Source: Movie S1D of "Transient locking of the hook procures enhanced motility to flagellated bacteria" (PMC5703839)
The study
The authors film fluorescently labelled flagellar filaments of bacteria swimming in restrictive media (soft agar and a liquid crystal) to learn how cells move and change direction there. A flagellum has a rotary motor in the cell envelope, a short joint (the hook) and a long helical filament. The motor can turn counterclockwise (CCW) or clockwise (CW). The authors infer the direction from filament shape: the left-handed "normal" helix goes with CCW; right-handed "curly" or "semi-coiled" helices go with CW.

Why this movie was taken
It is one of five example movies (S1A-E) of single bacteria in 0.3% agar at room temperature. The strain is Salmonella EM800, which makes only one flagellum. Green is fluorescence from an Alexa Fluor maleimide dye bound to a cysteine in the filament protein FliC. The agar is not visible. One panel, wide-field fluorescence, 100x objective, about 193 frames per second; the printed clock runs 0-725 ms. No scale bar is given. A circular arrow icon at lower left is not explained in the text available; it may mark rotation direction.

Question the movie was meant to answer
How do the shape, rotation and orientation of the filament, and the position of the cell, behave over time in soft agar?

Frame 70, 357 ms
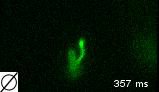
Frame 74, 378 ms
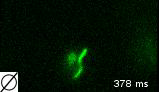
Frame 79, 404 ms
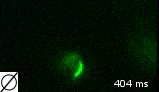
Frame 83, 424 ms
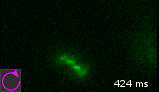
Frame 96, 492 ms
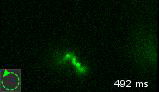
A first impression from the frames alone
The ends may exchange roles, so the late haze-first drift may not be body-first. Seen: during the pause the end on the lobe side stays nearly fixed while the opposite filament end retreats and merges into haze (frames 70-79). At frame 81 the brightest part lies near that fixed end, with haze on the other side. Followed by position, this end becomes one end of the compact band, then the limb beyond the bend (96-99), then the bright patch (101) and the sharp end that persists to frame 141. The sharp end late in the movie may therefore come from the region that earlier held the presumed body, while the late haze includes the side to which the filament folded. Yet at frame 141 the sharp end looks like a clean thin tip with no lobe. Either the ends were exchanged during the compact phase, the early lobe was mostly defocused filament, or the haze holds only filament. Under the last reading, drift toward the haze would be filament-first, contrary to the simple CCW-pushing account in the notes.

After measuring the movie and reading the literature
Late swimming is most likely still body-first
In this one trapped bacterium, waves on the flagellum run from the blurred lobe to the tip before it flips and from the hazy side to the sharp end afterwards, which, with where the filament first changes shape, makes it likely but not certain that the body still leads the later movement.

What cannot be tested comes first: the body carries no label, so the base of the filament is never seen directly. This is one cell and one event.

A one-flagellum Salmonella, trapped in soft agar, stops turning its filament, folds it and drifts away with a hazy end leading. The first reader saw that the end that stayed put seems to become the late sharp end, and asked whether the drift could be filament-first.

The position trace is largely right. The lower end stays near (74,76) from frame 65 to 81 while the other end retreats, and it connects to the late sharp end. Haze and sharp end then move left at about a quarter pixel per frame.

Equating that fixed end with the body is not supported. From frame 72 it is a thin filament segment, with the blurred lobe beside it, higher and to the left, on the side of the later haze. The sharp arc then shortens down into the lower-right ball, as if the free tip were drawn there. The tip touches the haze at frames 77-82, so this is inference.

A test that avoids the trace is wave direction. Before the flip 95% of fast wave power runs from lobe to tip; after it 93% runs from haze to sharp end. All 27 axis and window choices agree in each phase, but only 5 of 8 short late windows do; the last 20 frames are inconclusive. The main direction in 4 of 4 sister movies is from presumed body to thin tip, although S1C is near the frame-rate limit and 3 of 12 early windows in S1E run the other way without explanation.

Waves give thrust, not the base. A left-handed filament turning CW with its base at the sharp end would look alike, as inferred for Pseudomonas pullers. Three points argue against that. A smooth, bump-free piece appears first on the haze side at frames 96-99, where the base should be, though focus may contribute. The last frame ends in a clean tip. The authors' CW filaments are curly or semi-coiled.

Base and tip swapping sides is the paper's own reversal (Figs 3 and 5). Waves running away from the body in forward swimming are known in E. coli. What is left is a small check of an untraced movie, which favours ordinary body-first pushing at about 85%. The cause of the fold, including hook locking, was not tested here.

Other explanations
(1) Filament-first pulling, base at the sharp right end, filament in the haze: about 6%. A left-handed filament turning CW gives the same waves and drift, as inferred for P. putida pullers. Against: frames 96-141 are labelled CCW by the authors and their CW filaments are curly or semi-coiled, well separated by pitch in Fig. S4; shape change starts on the haze side; clean final tip. The label itself is inferred from shape, so it is not independent of shape. (2) Unnoticed half-turn of the compact structure, frames 81-96: about 3%. The ends and the band move smoothly through consecutive 5 ms frames 83-96; frames 81-83 are the weakest step. It would not alter the late wave result. (3) The early lobe is mostly defocused filament and the body is unseen: about 6%. Width cannot exclude it; a dim rod-like body is visible in S1A, S1B and S1C. It does not alter the thrust direction. (4) Aliasing: a true frequency above 96.5 Hz would reverse the apparent direction. Not excluded by this movie alone; unlikely to change between 73 Hz early and 81 Hz late. It may explain the 92 Hz late windows and weaken S1C; the reversed S1E windows peak at 40-44 Hz, at the band edge, and are unexplained.

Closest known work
PMC5703839 (source, opened): same strain, medium and event; base and tip exchange sides, then CCW pushing. It is the nearest; the only thing left over is the wave-direction check of S1D, which supports it. PMC7522084 (opened, passages): E. coli ATCC10798 waves run away from the body in forward swimming and towards it in backward swimming; same diagnostic, right-handed filaments, other medium. PMC5711944 (opened, passages): P. putida push, pull and wrapped modes, pulling attributed to left-handed bundles turning CW; nearest to rival 1, different species with a polar tuft. PMC7326100 (opened, passages): E. coli reversal without motor switching or shape change; here shape changes. PMC13188907 (opened, passages): P. aeruginosa filaments swing in soft agar while the body is confined; no filament-first test in the passages read. PMC1855780 could not be opened.

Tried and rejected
Automatic following of the retreating tip: jumps onto the haze ridge at frame 77, no identity claimed after 76. Whole-object angle and length: contaminated by the glow at right. CW-phase wave direction: inside the null in every band tried (0.58-0.70). Unfiltered wave test: mixed slow 6-10 Hz body roll with the filament wave, replaced. Transverse width as a body marker: fails, since the blurred early tip is as broad as the lobe. Pause control in S1B: 0.70 and 0.51, with less fast motion (0.45, 0.44 vs 0.71, 0.70 px). S1E windows 73-104 go against the expected direction and are unexplained.

